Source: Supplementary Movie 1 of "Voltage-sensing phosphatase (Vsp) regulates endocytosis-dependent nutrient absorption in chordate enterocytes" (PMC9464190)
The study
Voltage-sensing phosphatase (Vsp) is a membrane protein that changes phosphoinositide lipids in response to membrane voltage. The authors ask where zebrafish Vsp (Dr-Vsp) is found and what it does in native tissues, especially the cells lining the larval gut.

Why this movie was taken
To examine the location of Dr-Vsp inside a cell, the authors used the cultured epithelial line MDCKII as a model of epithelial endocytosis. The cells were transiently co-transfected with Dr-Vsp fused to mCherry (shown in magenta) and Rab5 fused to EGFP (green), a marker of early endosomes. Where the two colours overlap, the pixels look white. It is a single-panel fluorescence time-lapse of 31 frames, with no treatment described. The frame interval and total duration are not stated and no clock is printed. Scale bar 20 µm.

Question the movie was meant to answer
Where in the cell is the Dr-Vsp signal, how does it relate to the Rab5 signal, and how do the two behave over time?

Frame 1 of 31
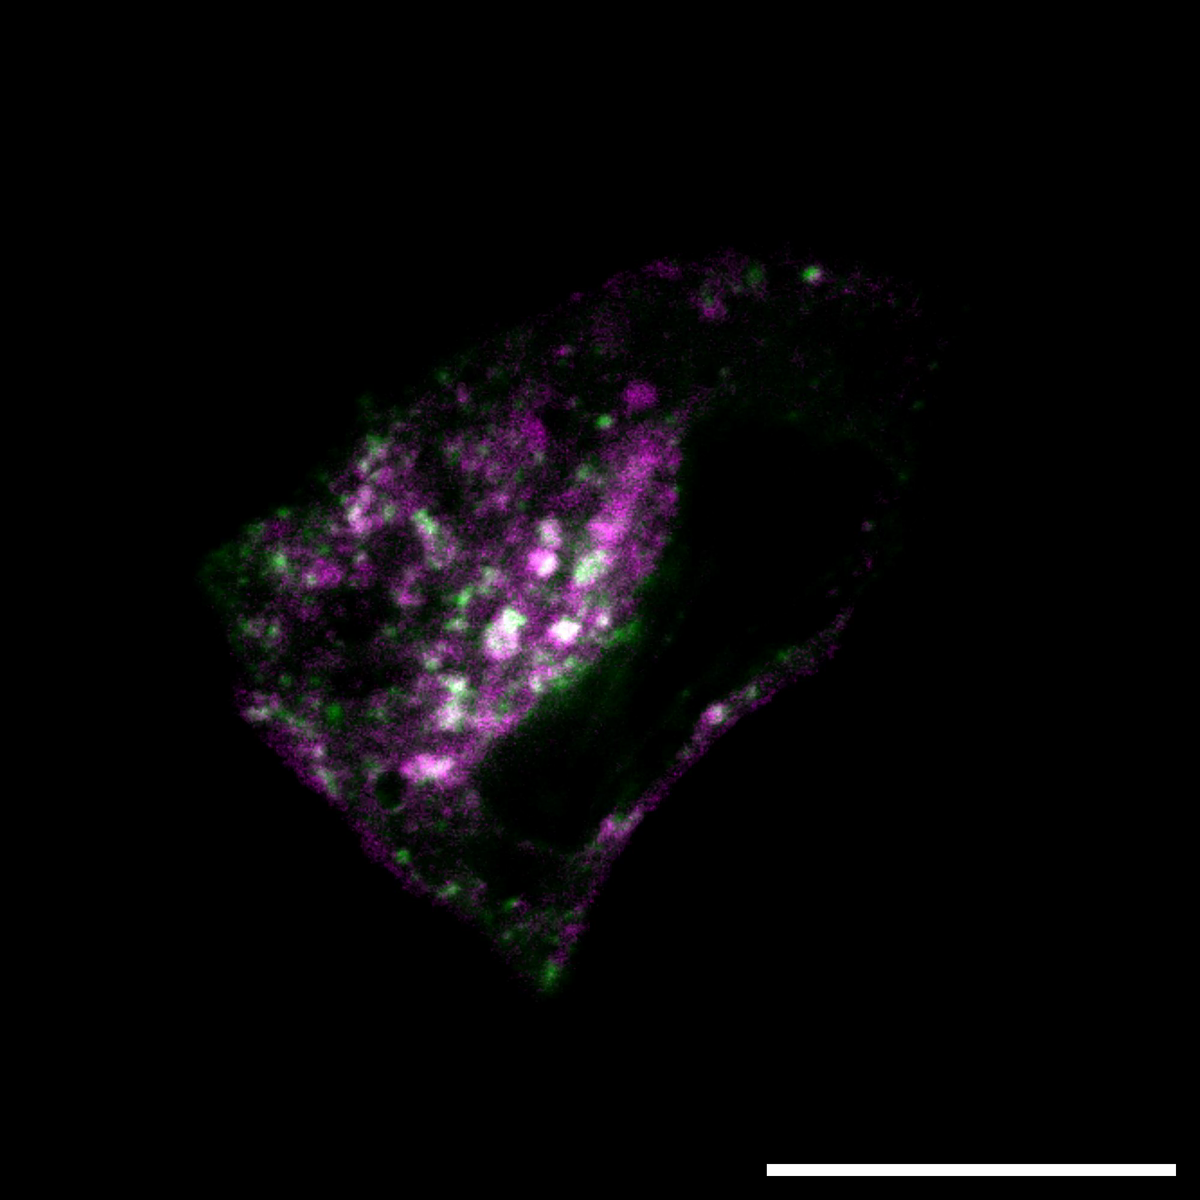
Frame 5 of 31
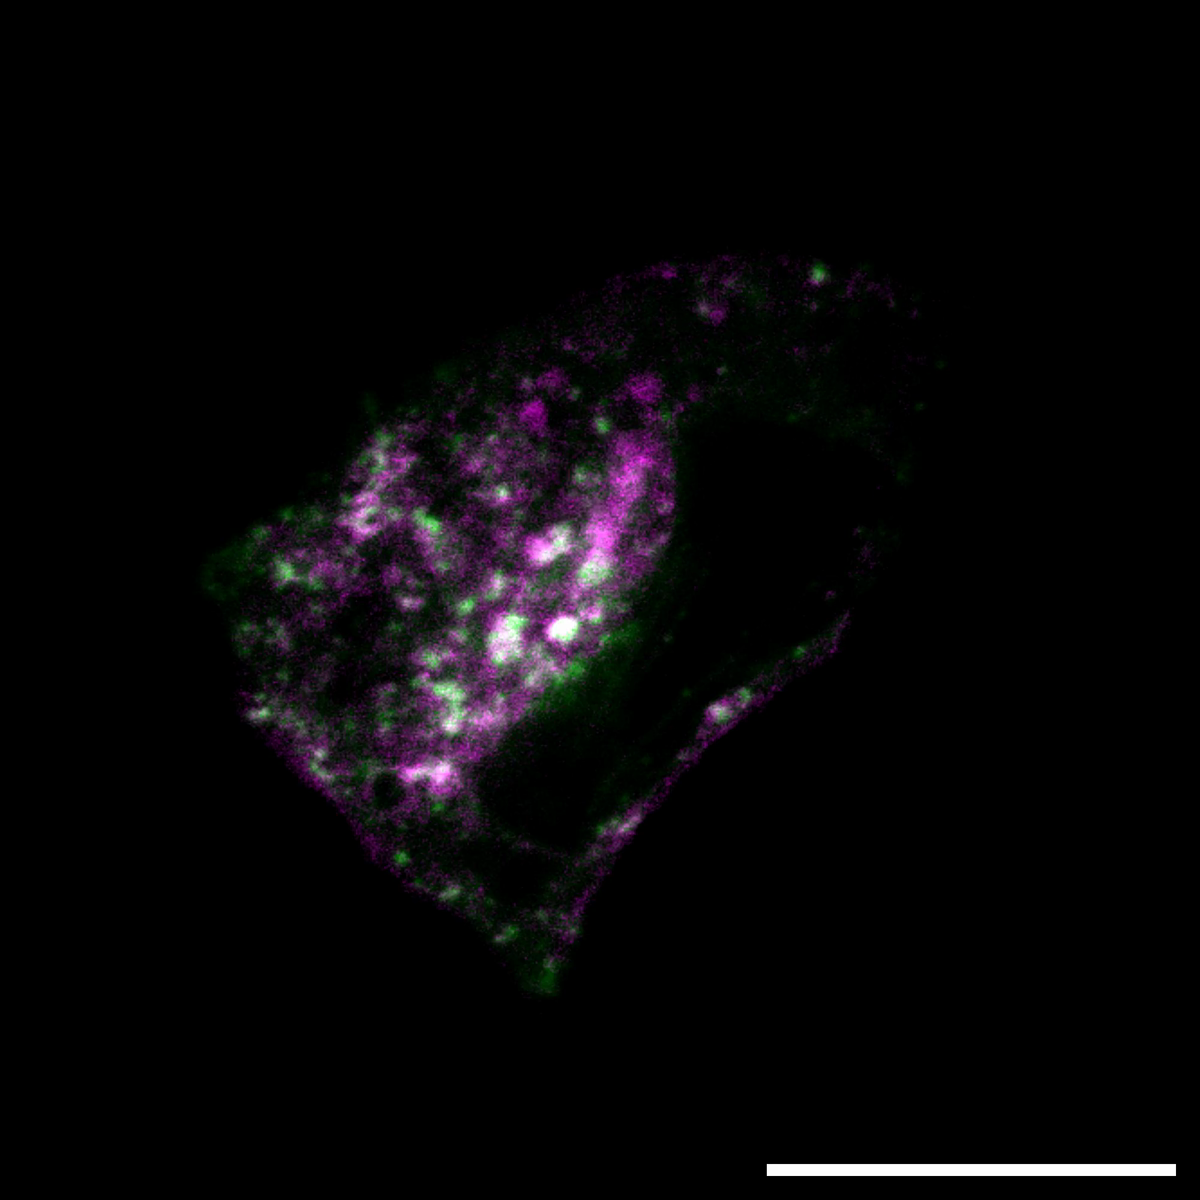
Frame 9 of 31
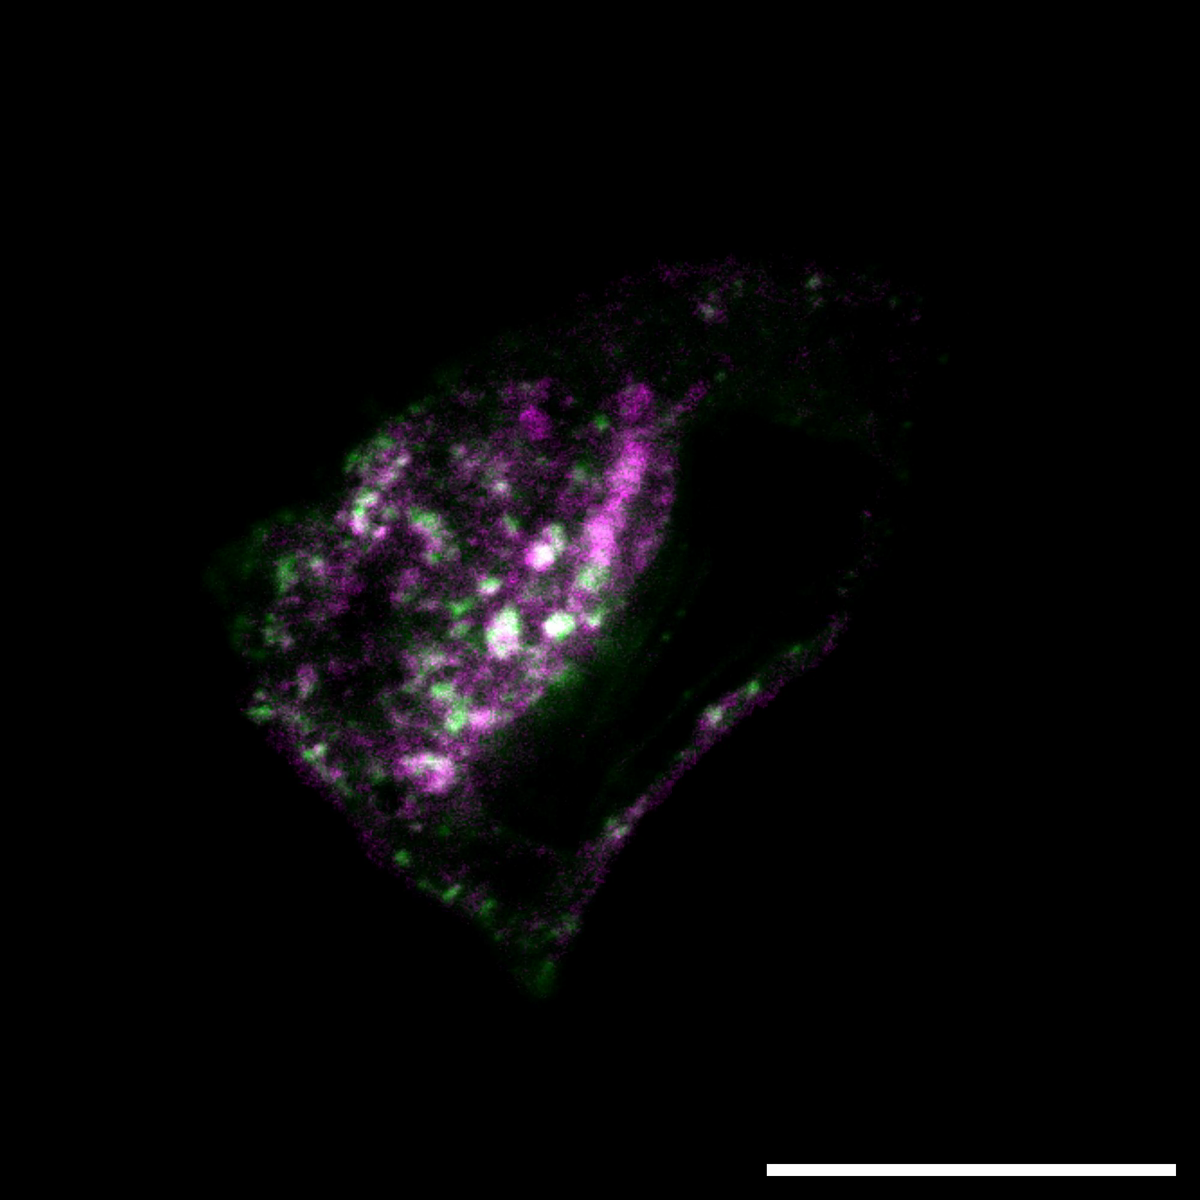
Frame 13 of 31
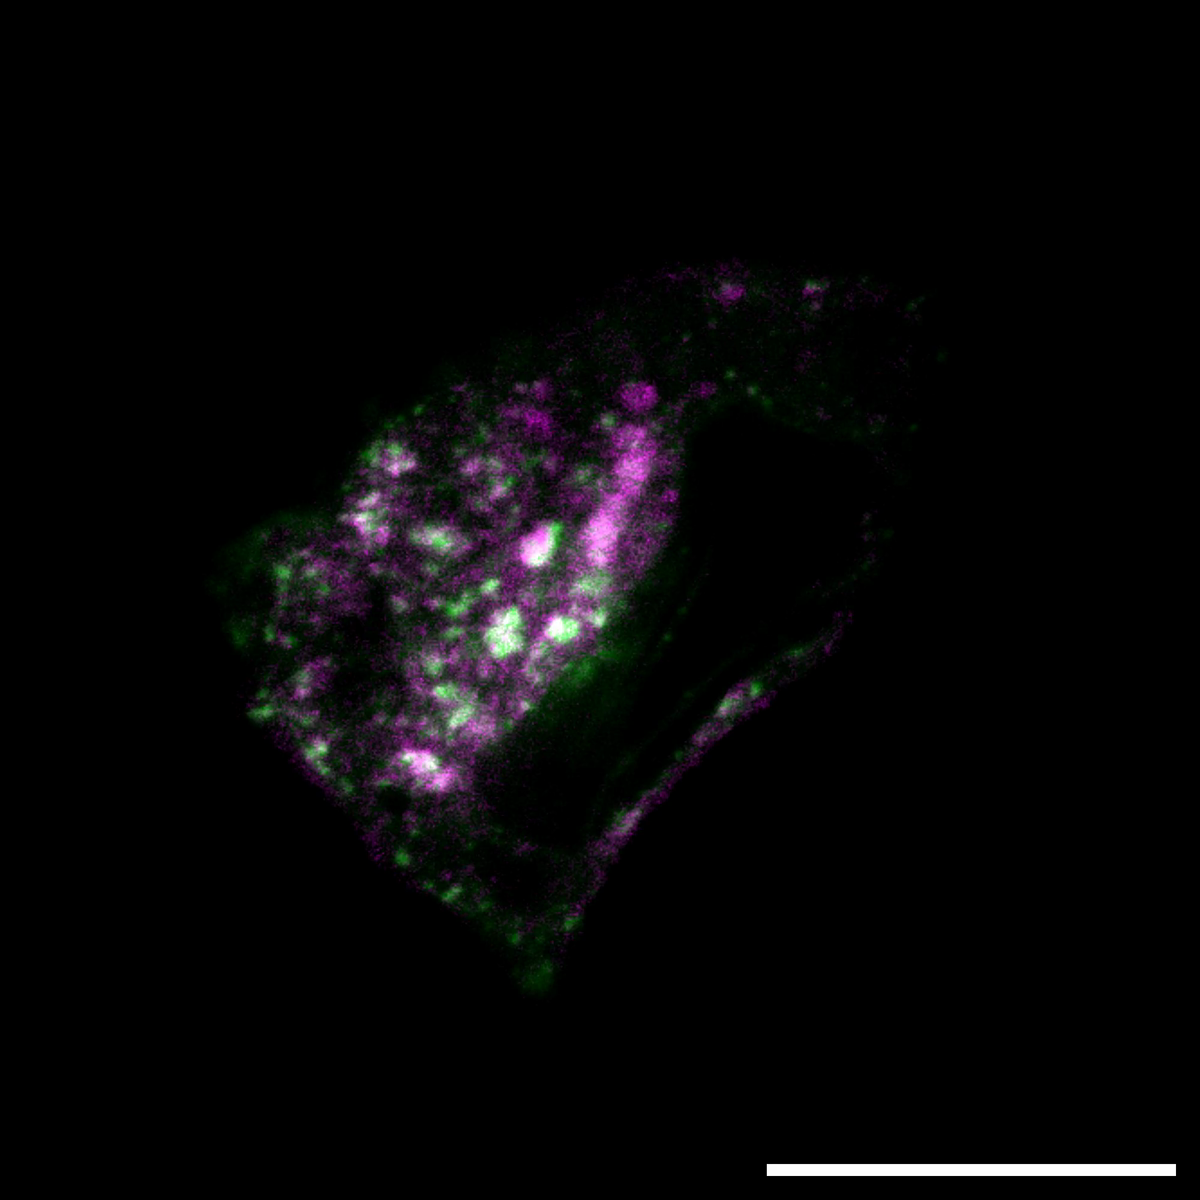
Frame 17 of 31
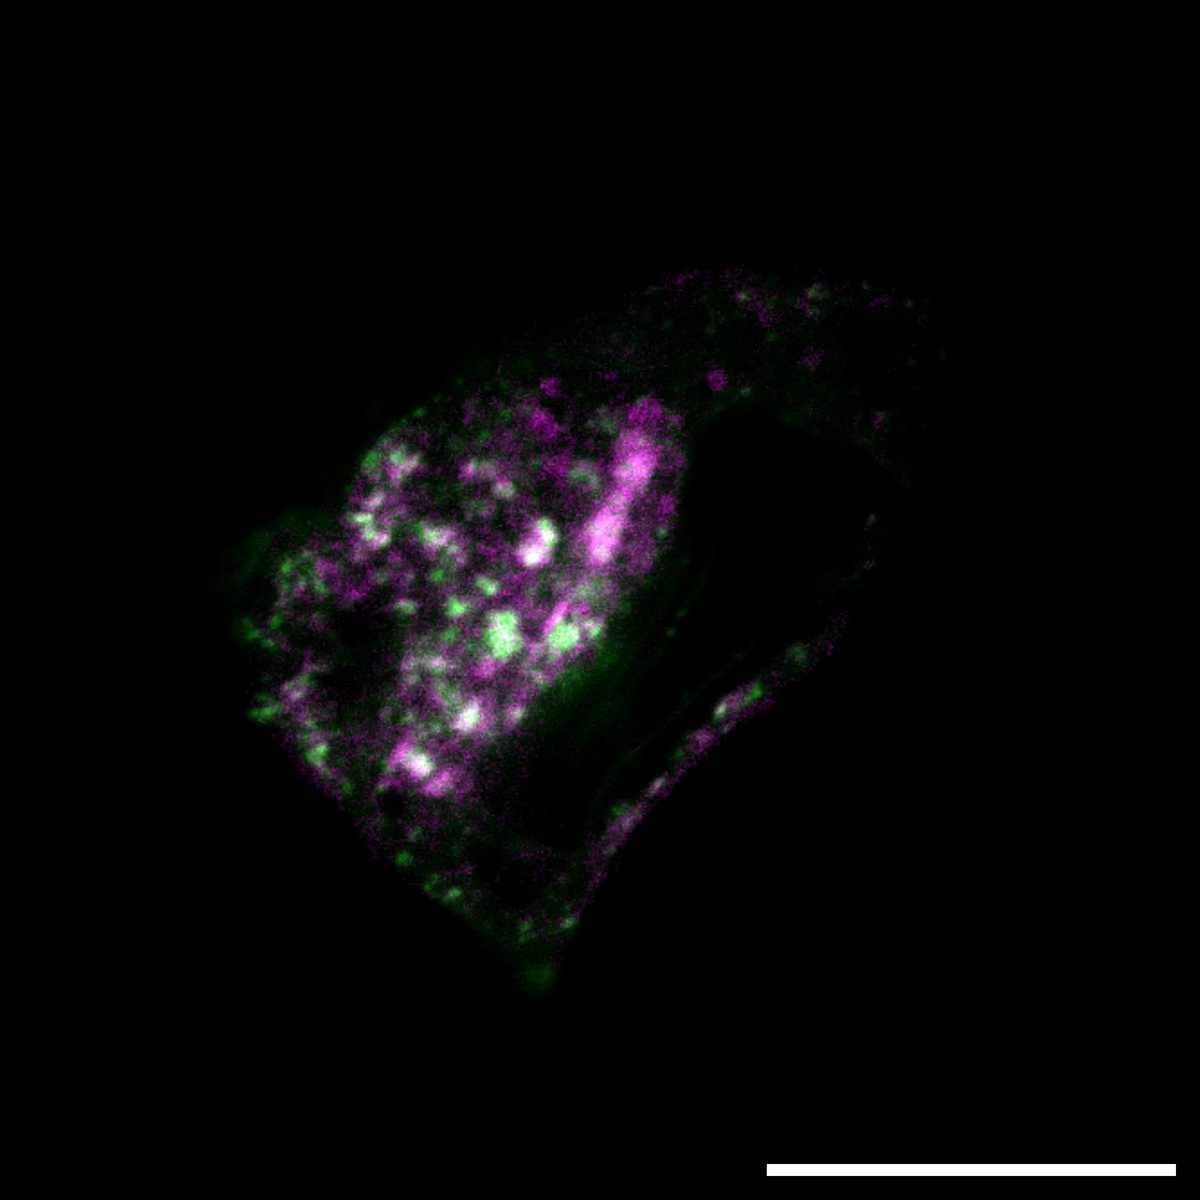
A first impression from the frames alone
A Rab5-poor Dr-Vsp compartment gains Rab5, narrows and becomes two-lobed. Seen: the band begins as a broad, diffuse Dr-Vsp streak with little Rab5. It narrows and brightens by about frames 9-14. From about frame 16 it has two lobes, and the lobe nearer the large endosomes is the first to look strongly double-positive. By frames 23-31 both markers run along it. The earlier measurement put the Rab5 rise at about fivefold, against roughly half for Dr-Vsp. Established: Rab5 is recruited to early-endosomal membranes, and Golgi and recycling compartments exchange membrane with them. Inference: early-endosomal membrane may be accumulating on or fusing with a juxtanuclear Dr-Vsp store, or Rab5 may be recruited directly. The notes cover the Rab5 gain; the simultaneous condensation and lobing suggest that the compartment reorganises, not just that its label changes. Rab5 overexpression or a slow axial drift remain alternatives.

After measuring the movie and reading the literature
Membrane bar brightens in both colours
In the one cell filmed, a bar of zebrafish Vsp beside the nucleus became brighter and also showed more of the early-endosome marker Rab5, but its colour changed no more than that of other spots in the same cell, so membrane joining is not shown.

The tests that would decide this cannot be run here: there is no z-stack, no Golgi or Rab11 label in this cell, and no Rab5-alone or phosphatase-dead cell. The test that could be run, comparing the band with other patches of the same cell, came out against a special Rab5 excess. Everything below concerns 1 band in 1 cell.

Seen: beside the nucleus of an MDCKII cell, a bar rich in Dr-Vsp gains Rab5. In its middle Rab5 goes from 49 to 130 grey levels and Dr-Vsp from 145 to 171; the upper lobe behaves similarly. Only 0.2% of matched masks gain as much Rab5. Fivefold is right only above local background.

The reshaping is weaker than described. Width dips from 1.69 to 1.51 µm and then reaches 1.85, partly through saturation. Two peaks exist before frame 16; the valley deepens from 0.85 to 0.70.

The meaning is less special than the gain. The whole cell turns greener, as does the Rab11 cell of Movie 2. Other endosomes gain about 1.4-fold in Rab5/Dr-Vsp, and 28% of masks match the band's ratio change. Following the ridge, the excess over global drift is 1.4- to 1.6-fold in the less saturated parts; in fixed patches it is only 1.13-fold, against 1.01-fold in other brightening patches, and Rab5-poor patches elsewhere gain more (1.57 against 1.25). Meanwhile the cell footprint shrinks 13% and the band's total signal rises in both colours. A body becoming denser or entering the optical section explains most of this; that movement is inferred.

Three observations keep real acquisition possible. Rab5 lags Dr-Vsp by two to five frames, although Movie 2 also has many lagging patches (37% against 43% in the band). The markers become more alike in space inside the band, correlation 0.77 to above 0.9, but not outside. A nearby Dr-Vsp body stays Rab5-poor, although a second one doubled its low ratio.

Fusion with the Rab5-rich endosome at the lower end is not supported: it fades and moves away without visible merger.

The paper shows this cell once, with the band Rab5-poor, and claims only broad overlap. The nearest opened work is ARF1 compartments gaining Rab11; I found no report of Rab5 gain on a Vsp compartment.

Verdict: real local brightening of both markers; cause untested, and a distinct Rab5 gain is unlikely.

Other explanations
1. Real Rab5 acquisition along the band, by recruitment or many small fusions, including transfer from a neighbour: about 20%. FOR: lag; Rab5/Dr-Vsp spatial correlation in the band rises 0.77→0.91-0.94 while the rest of the cell stays 0.84-0.87; a nearby Dr-Vsp body stays Rab5-poor (Rab5 9-27 at Dr-Vsp 80-113). AGAINST: the excess over drift is no larger than in other patches; 28% of masks match the ratio gain; Movie 2 shows lags >=4 frames in 37% of points; 1 cell.
2. Fusion with the Rab5-rich endosome at the band's lower end: under 5%, counted within rival 1. FOR: it fades (190→92) as the band gains. AGAINST: it moves away (y 572→597) and no merger is visible.
3. Only display, bleaching or bleed-through: about 10%. FOR: drift in both movies; saturated lower lobe. AGAINST: Rab5-poor neighbour; absolute gain beyond 99% of masks.
4. Caused by Dr-Vsp activity: untested; no phosphatase-dead or Rab5-alone cell.

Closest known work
Nearest opened: PMC11567898 (passages read): ARF1 compartments gradually gain Rab11 while shedding ARF1 in HeLa cells. Same kind of event, a compartment gaining a Rab; different Rab and compartment, followed in 11 videos rather than one cell.
PMC8106955 (passages): MDCK-Ii and HeLa Rab5 endosomes fuse homotypically and lose Rab5 stepwise; same cell family and marker, opposite direction. 
PMC9359993 (passages): kiss-and-run of Rab5 vesicles with SNX1 compartments; brief events. 
PMC6456211 (passages): apical endogenous VSP; notes intracellular mouse and human VSP when overexpressed; static. 
PMC9464190 (source): same cell, static overlap. 
PMC6858330 (abstract only): yeast Rab5 machinery at the TGN. 
Left as new, if real: Rab5 gain on a Dr-Vsp-rich juxtanuclear body; no such report found in 10 searches at most.

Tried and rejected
Lateral drift: at most about 6 px, 0.3 µm. Spliced or repeated frames: frame difference steady. First lower-end window: rejected, it mixes in the Rab5-rich endosome. Tracker of the Dr-Vsp-only body jumped onto the band after about frame 20; redone with a bounded search, whose peak still wanders. A second Dr-Vsp-rich body doubled its ratio from a low level (0.15→0.29), which weakens that control. Pixel slope after drift correction 0.46→0.53, with a dip to 0.37: weak. Movie 2 neighbour cell with almost no Dr-Vsp turns three times greener (1.8→5.8) but is cut by the frame edge. Null test of excess and lag: came out against a band-specific Rab5 excess; 44 and 84 comparison points overlap and are few. Lobing as a new event at frame 16: rejected.

